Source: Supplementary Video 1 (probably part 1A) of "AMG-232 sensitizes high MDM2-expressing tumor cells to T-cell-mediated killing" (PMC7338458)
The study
The authors culture human ovarian clear cell carcinoma lines with wild-type p53 (OVTOKO, OVMANA, TOV-21G) with the human cytotoxic T-cell line TALL-104, and test how MDM2 level, MDM2 siRNA or the MDM2 inhibitor AMG-232 affects what happens to the tumor cells.

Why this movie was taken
It seems to be a close-up example of the co-culture. Tumor cells were plated overnight in a chamber slide; T-cells in suspension were added at 2 per tumor cell, with 1 µM ethidium homodimer-1, a dye that cannot enter intact cells and labels dead cells red. The grey image is transmitted light. Two cropped fields, one above the other, are seen at the start and only the upper at the end; no labels are visible in these two frames, so the cell line or treatment in each is unsure. The legend gives one image every 10 or 15 min for 8 or 12 h; no clock or scale bar is visible.

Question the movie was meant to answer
How do tumor cells and added T-cells behave together over several hours, and which cells, if any, take up the dead-cell dye, and when?

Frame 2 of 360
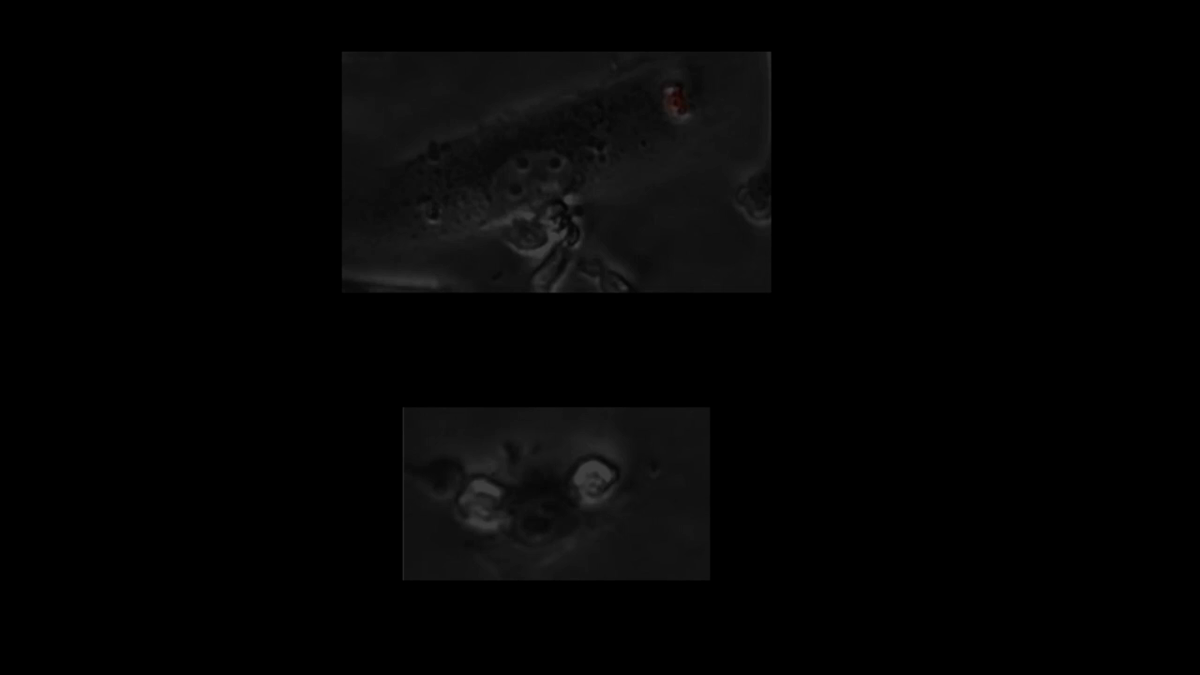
This co-culture brings ovarian carcinoma cells together with TALL-104 cytotoxic T-cells. In other work, TALL-104 cells recognise tumor cells without classical MHC restriction, adhere tightly and release perforin and granzymes at the contact. MDM2 normally restrains p53 by ubiquitinating it, so MDM2 level or AMG-232 could shift how readily a wild-type-p53 tumor cell dies under attack. The experiment asks whether contact leads to membrane failure, which would let ethidium homodimer-1 reach nucleic acids.

At the start, the tumor cells look alive. In the upper field, a large cell is well spread and firmly attached, with a smooth oval nucleus, several distinct nucleoli and granular cytoplasm, and neither nucleus nor cytoplasm takes up dye. Small refractile cells, probably T-cells, crowd its edge beside the nucleus, with elongated cells or processes adjoining them. In the lower field, two rounded, refractile cells, also probably T-cells, flank a thinner, flattened cell, and none is labelled. Contact therefore already exists without detectable permeabilisation, though one frame cannot show whether any lethal synapse has formed.

The only dye-positive object is a small compact body over the far end of the large cell. Its size suggests a dead T-cell or a fragment of a cell, one that lost membrane integrity before this frame, rather than death of the tumor cell.

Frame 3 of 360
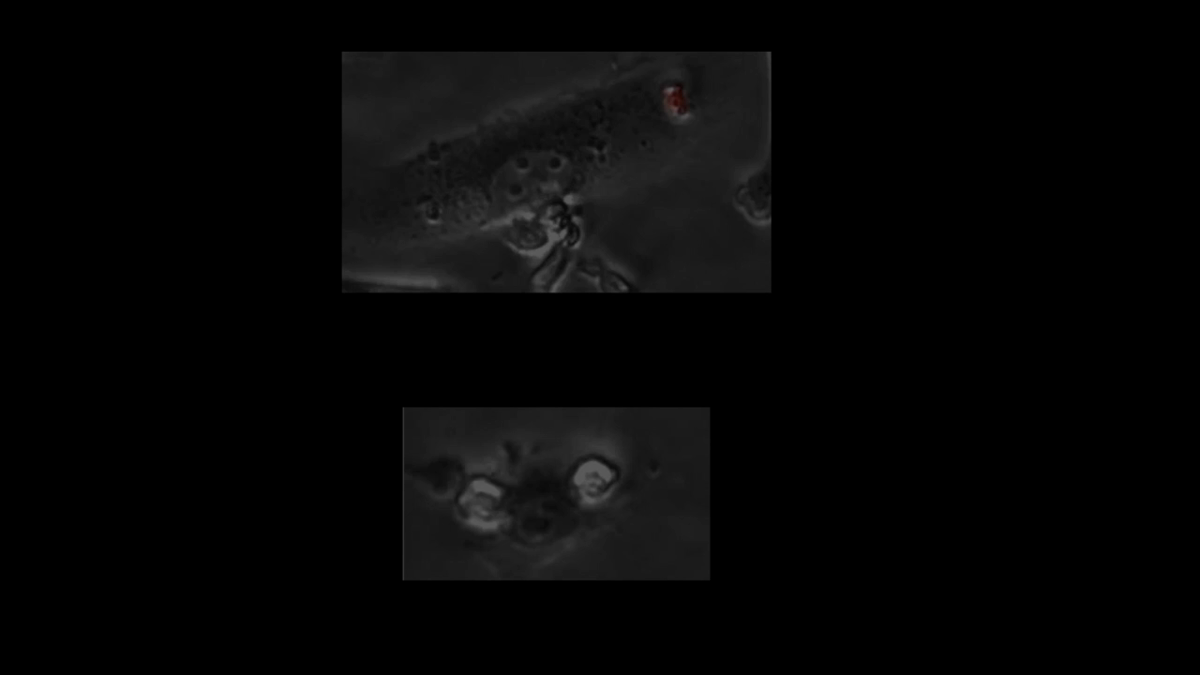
Neither the carcinoma cells nor the T-cells visibly changed over this step. The large tumor cell keeps its spread outline, oval nucleus, nucleoli and cytoplasmic granules, and stays free of ethidium homodimer-1. The cluster at its edge keeps the same contacts and shapes, down to the folds of the elongated cells or processes. In the lower field, the two refractile cells still flank the flattened cell, all unlabelled, and the small dead body in the upper field remains the only dye-positive object. The slight overall brightening looks like a fade-in, so it does not mean that cells are rounding up.

This stillness says little about whether killing has begun. Living T-cells usually shift shape within minutes, and 8 to 12 h at the stated interval gives far fewer than 360 images, so these two frames probably show the same or nearly the same time point.

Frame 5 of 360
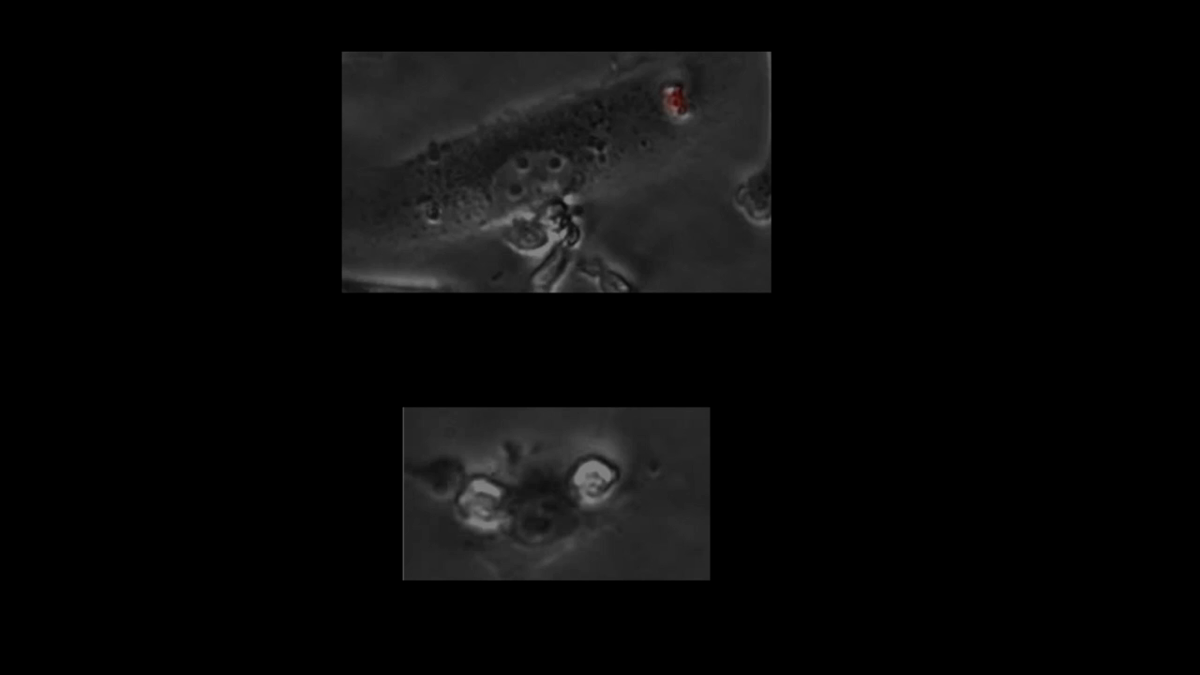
The co-culture is still in its starting state: neither the carcinoma cells nor the probable T-cells have moved, changed shape or newly taken up ethidium homodimer-1. The large tumor cell keeps its sharp nucleoli, granules and straight, spread margins, so its adhesions and membrane appear intact despite the cells clustered beside its nucleus. The dead body at its far end looks slightly stronger only because the whole picture is still fading in, so this is not further dye entry.

In the lower field, the flattened cell between the two refractile cells now shows a faint rounded outline with darker spots inside, probably a nucleus with nucleoli. That fits an attached, living tumor cell touched on both sides, though the contacts alone cannot show whether either T-cell has delivered granules. These frames most likely still repeat one time point, so they give no measure of how long the tumor cells resist.

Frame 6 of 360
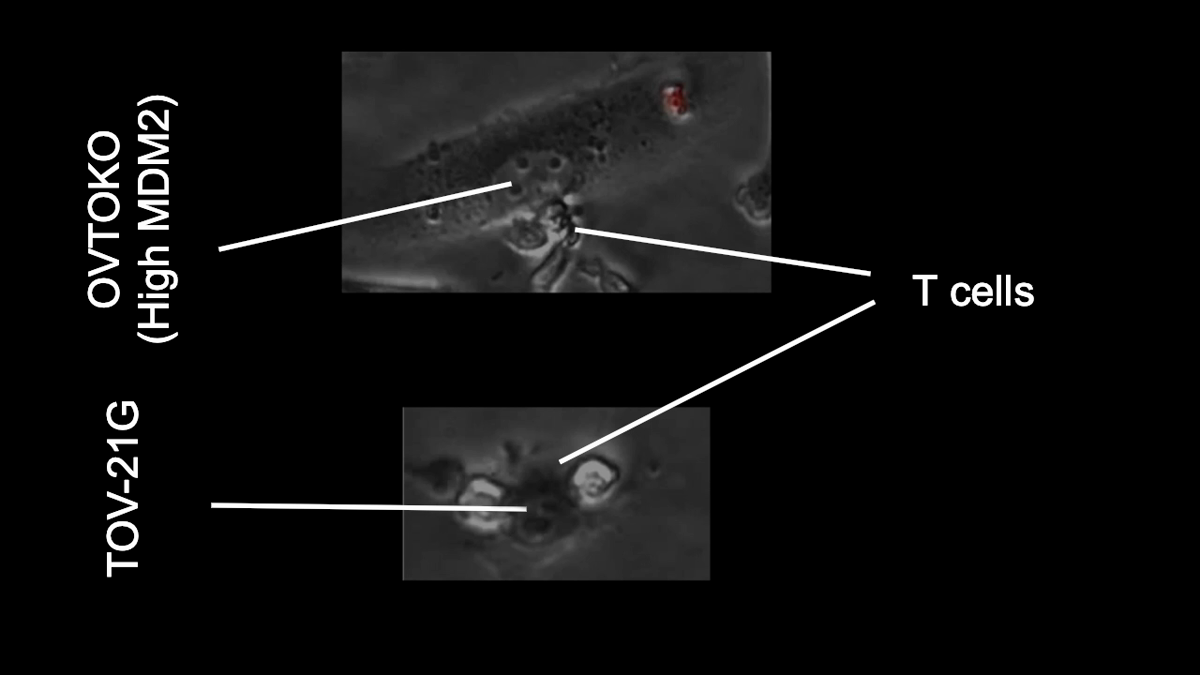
The cells themselves do not change over this step, but labels now identify them, so the movie becomes a comparison of two tumor lines meeting the same kind of T-cell. The large, well-spread cell is OVTOKO, marked high MDM2, and the cluster beside its nucleus is confirmed as T-cells. The flattened cell in the lower field is TOV-21G, which presumably has less MDM2. The lower T-cell pointer ends in the dark area next to one refractile cell, so calling both refractile cells T-cells remains probable.

Both lines carry wild-type p53. High MDM2 would keep p53 low by driving its degradation, which could limit induction of pro-apoptotic genes such as PUMA and make OVTOKO harder to kill. That is a hypothesis here: both tumor cells are touched or closely approached and exclude ethidium homodimer-1, so no difference in survival is visible yet. No label states a drug or siRNA treatment, and the dead body over OVTOKO is unchanged.

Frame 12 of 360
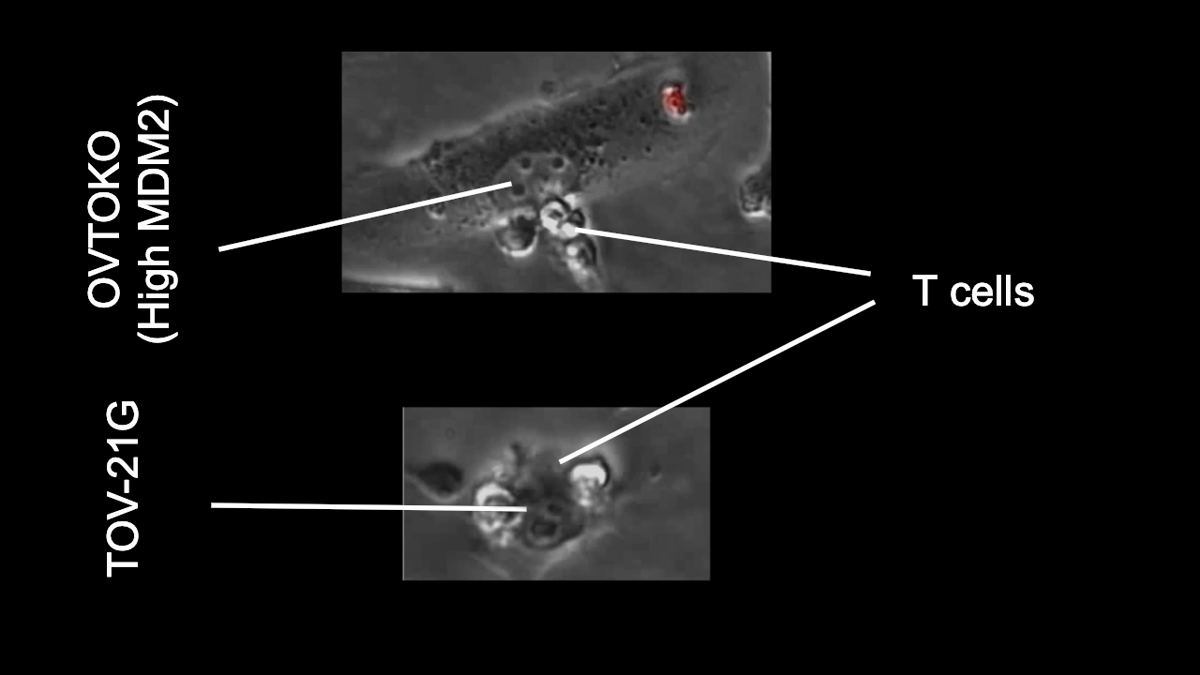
The T-cells are actively remodelling while they stay with their targets, and neither tumor cell has been permeabilised. Against OVTOKO, the T-cell cluster goes from folded and elongated to rounder and more refractile. One elongated body below it has shortened or been replaced by a compact cell, and its neighbour has withdrawn or left the crop. At TOV-21G, the refractile cells become lopsided, with rough, granular material on the side facing the tumor cell. Actin-driven crawling and probing would do this, and rounding onto a target can accompany synapse formation, but transmitted light cannot show granule delivery.

OVTOKO stays spread with clear nucleoli, and TOV-21G's nucleus is now plainer; both exclude ethidium homodimer-1. The old dead body remains the only labelled object.

All this change came in one jump followed by stillness, so each time point is held for several frames. One step is therefore probably 10 or 15 min, fast enough for T-cell motility but too early to compare the lines' survival.

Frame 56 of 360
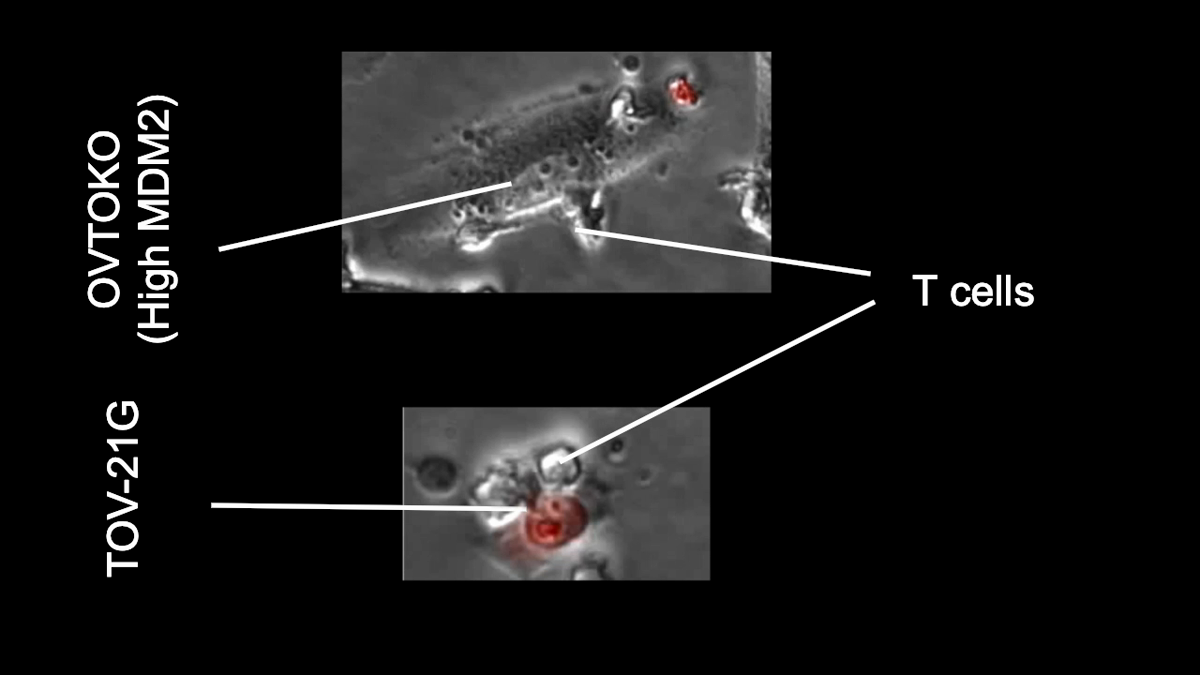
TOV-21G loses membrane integrity while its T-cells stay attached. The refractile cell at its side shifts over its top, probably the one now marked as a T-cell, and faint ethidium homodimer-1 then appears, at first stronger in the cytoplasm beside the nucleus than in the nucleus itself. Within two or three more time points the nucleus overtakes it, strongest in a nucleolus-like spot, while the cytoplasm keeps a weaker haze. The dye binds RNA as well as DNA, so this order fits entry through a leaky plasma membrane followed by capture on nuclear DNA and nucleolar RNA. There is no obvious blebbing or shrinkage beforehand, so perforin damage is plausible, though unproven. The attached T-cells exclude the dye.

OVTOKO stays spread and unlabelled, with clear nucleoli. One T-cell stretches along its edge, an elongated one crawls away, and another moves over its body, so it survives despite active engagement.

Dye is clear about 40 min after the first image and still rising at about 90 min, at the likely 10 min per image. In OVTOKO, p53 and p21 rise within 2–4 h of MDM2 inhibition [PMC5342744], so new p53-driven transcription is probably too slow to explain this death unless contact began well before recording; pre-existing differences could matter. One cell per line cannot establish MDM2 as the cause.

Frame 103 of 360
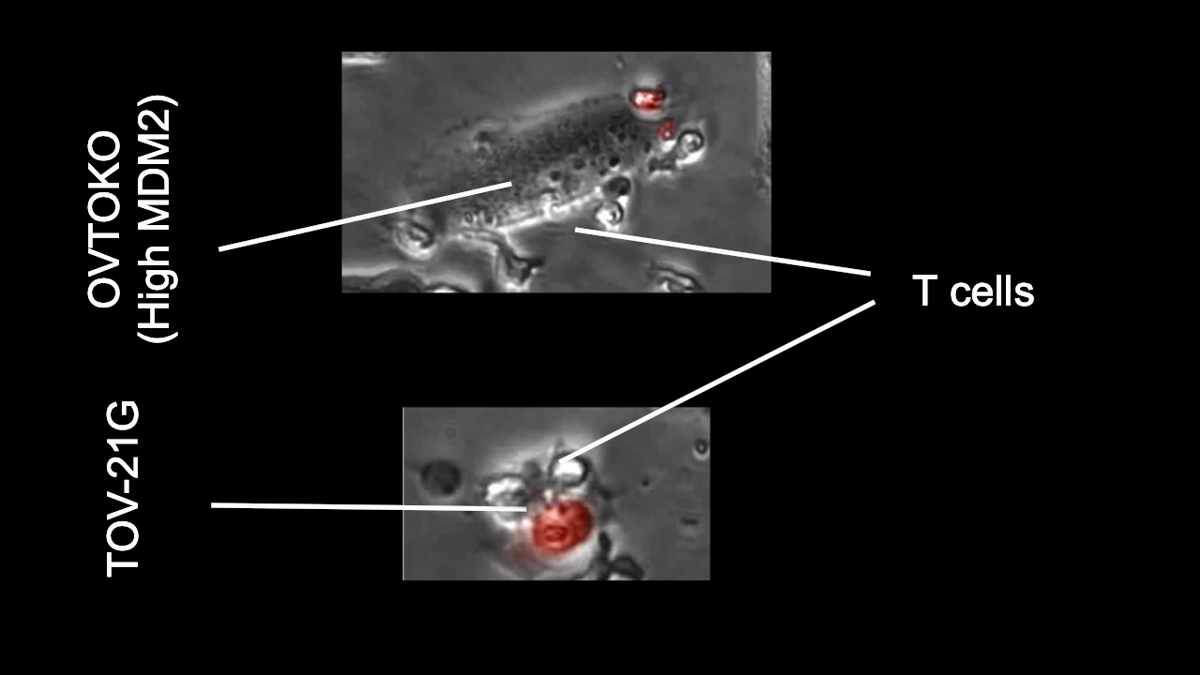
The two tumor cells now diverge clearly: TOV-21G's death is completed, while OVTOKO withstands repeated T-cell contacts. In TOV-21G, ethidium homodimer-1 builds up until it fills the whole rounded nucleus, while the cytoplasmic haze beside it stays weak and steady. This fits lasting membrane failure, with dye still accumulating mainly on nuclear DNA while some RNA probably remains in the dead cytoplasm. The nucleus does not visibly fragment. Two T-cells stay attached and exclude dye, although in other work killers leave an apoptotic target for another, and target death helps them disengage [PMC4979520]. A third, elongated cell crawls past and ends up beside the corpse.

OVTOKO excludes dye and keeps its nucleoli while one T-cell holds its lower margin by a narrow contact. Others crawl over its opposite end, and one of them rounds up and stays at that tip. Contact is therefore not lacking, but resistance and weak granule delivery cannot be told apart. Its far end draws in somewhat, and the old dead body moves inward with it, probably stuck to its surface. A second small dye-positive piece appears there beside a T-cell; it is probably debris, since OVTOKO's nucleus stays unlabelled.

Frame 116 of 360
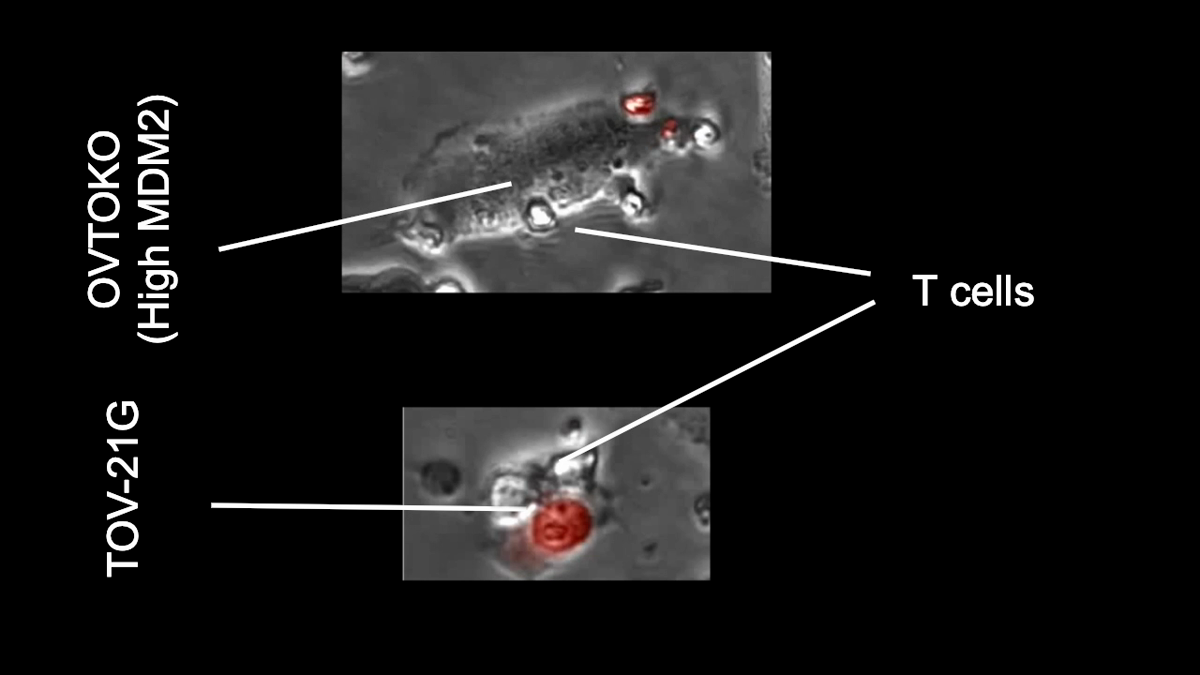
OVTOKO continues to tolerate T-cell contact, gaining a closer contact without taking up ethidium homodimer-1. A branched T-cell below its margin first folds against the edge; by the next time point a compact, refractile cell sits there, probably the same T-cell rounded up. Rounding can accompany a stop-and-engage response, but a synapse or granule release is not shown. The neighbouring T-cell keeps its contact, while the one at the far end moves outward and rounds up, leaving the small dye-positive body near OVTOKO's tip. OVTOKO stays spread, so there is still no sign of membrane failure. Its nucleus, clearly outlined at the start, is now hard to delimit, so some of the scattered dark spots may be vesicles or droplets rather than nucleoli.

TOV-21G's nucleus remains fully labelled and unfragmented, so its death has reached a stable end state. Two unlabelled T-cells keep reshaping against the corpse, but the elongated passer-by leaves, so contact there is partly transient. A small rounded body arrives beside the upper T-cell.

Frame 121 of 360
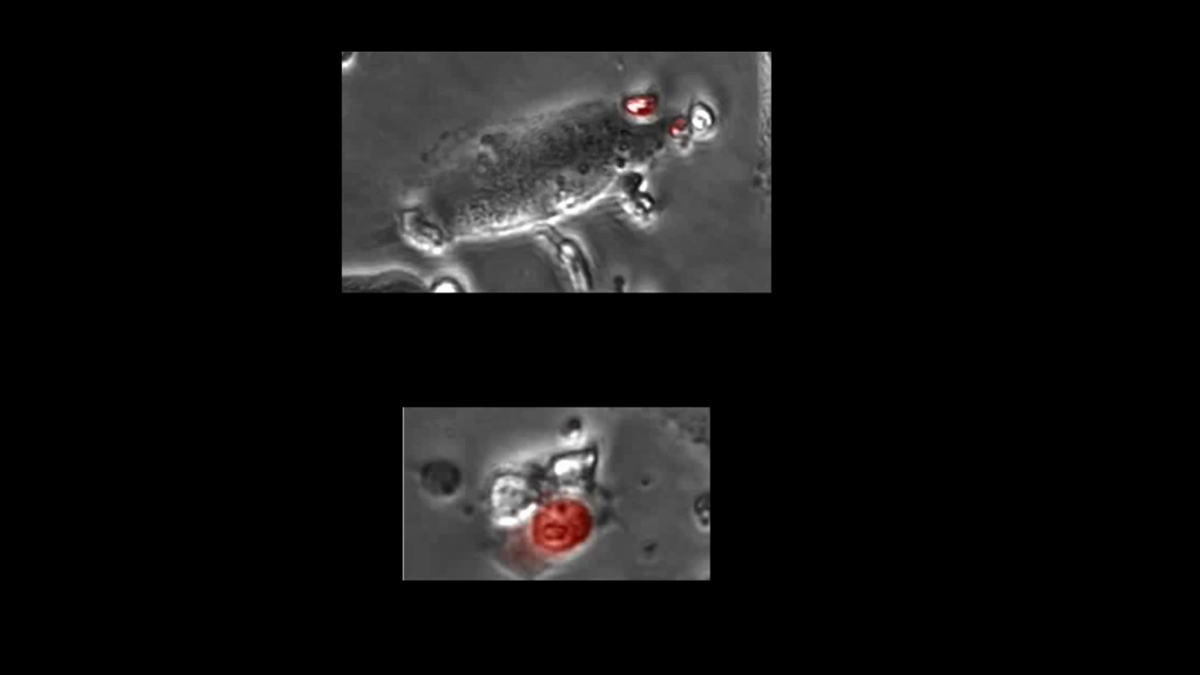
OVTOKO's closest T-cell contact proves short-lived, and the tumor cell survives it. The compact T-cell on its lower margin is gone; an elongated cell now meets the margin by a narrow tip, with its body stretched away from the tumor cell. This is probably the same T-cell repolarising to crawl off while a trailing tether still holds, though a second cell could have replaced it. A sustained stop at a synapse is therefore less likely here, but granules can be delivered within minutes, so a brief contact does not exclude an attack. The neighbouring T-cell also reshapes against the margin. OVTOKO's edge stays smooth where the T-cell sat, and its cytoplasm and nucleus still exclude ethidium homodimer-1.

TOV-21G's dead nucleus and attached T-cells look unchanged once the pointers disappear. Living T-cells rarely stay so still while those on OVTOKO move, so the lower field may be held on one image and should not be read as quiet T-cells.

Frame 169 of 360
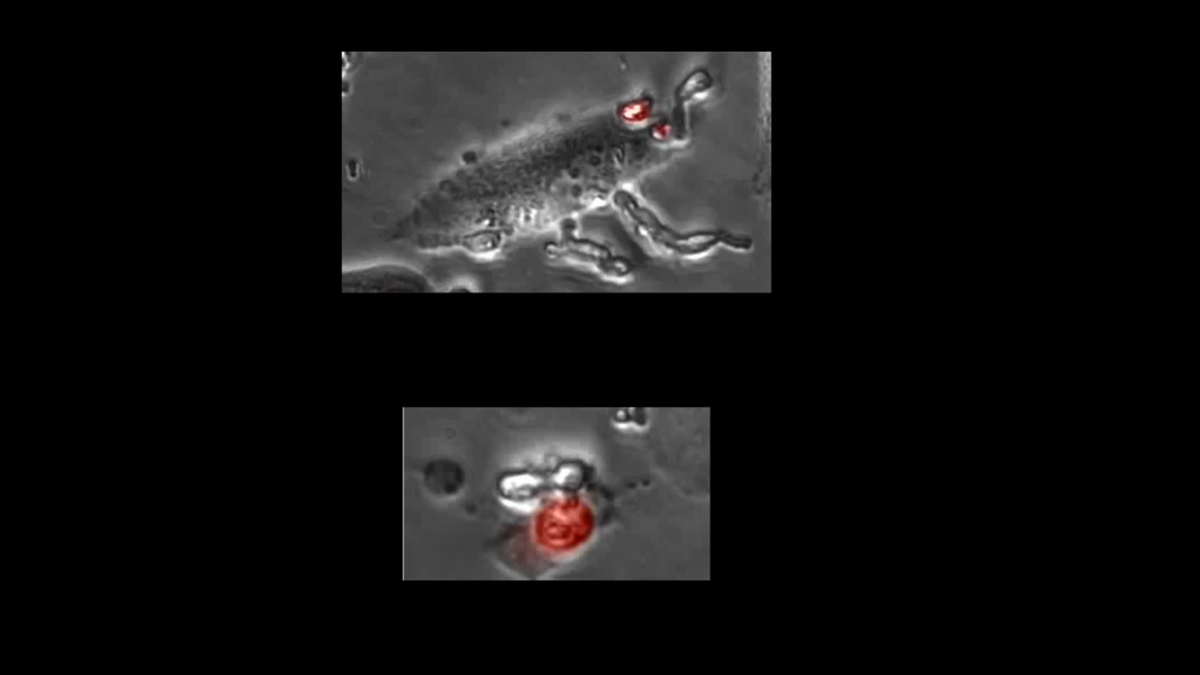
OVTOKO keeps excluding ethidium homodimer-1 while T-cells repeatedly attach, spread and stretch away along its lower margin. The elongated T-cell I read as leaving instead folds back and lies along the margin for several time points, then swings outward and keeps only a narrow contact. Its neighbour rounds up, then a very long T-cell touches the same place, either that cell stretched or a newcomer. Another flattens at the opposite end and slides inward, and the one at the tip stays tethered by a thin stalk. This looks like serial probing, though lethal granule delivery cannot be excluded.

OVTOKO also narrows and tapers to a point. Migration, partial loss of adhesion or T-cell pulling could each explain it; without dye or blebbing, it does not show death.

TOV-21G's corpse remains labelled and unfragmented. One T-cell apparently pulls away, others pass by, and one or two unlabelled cells keep reshaping on it. The earlier stillness there was therefore at most a temporary hold.

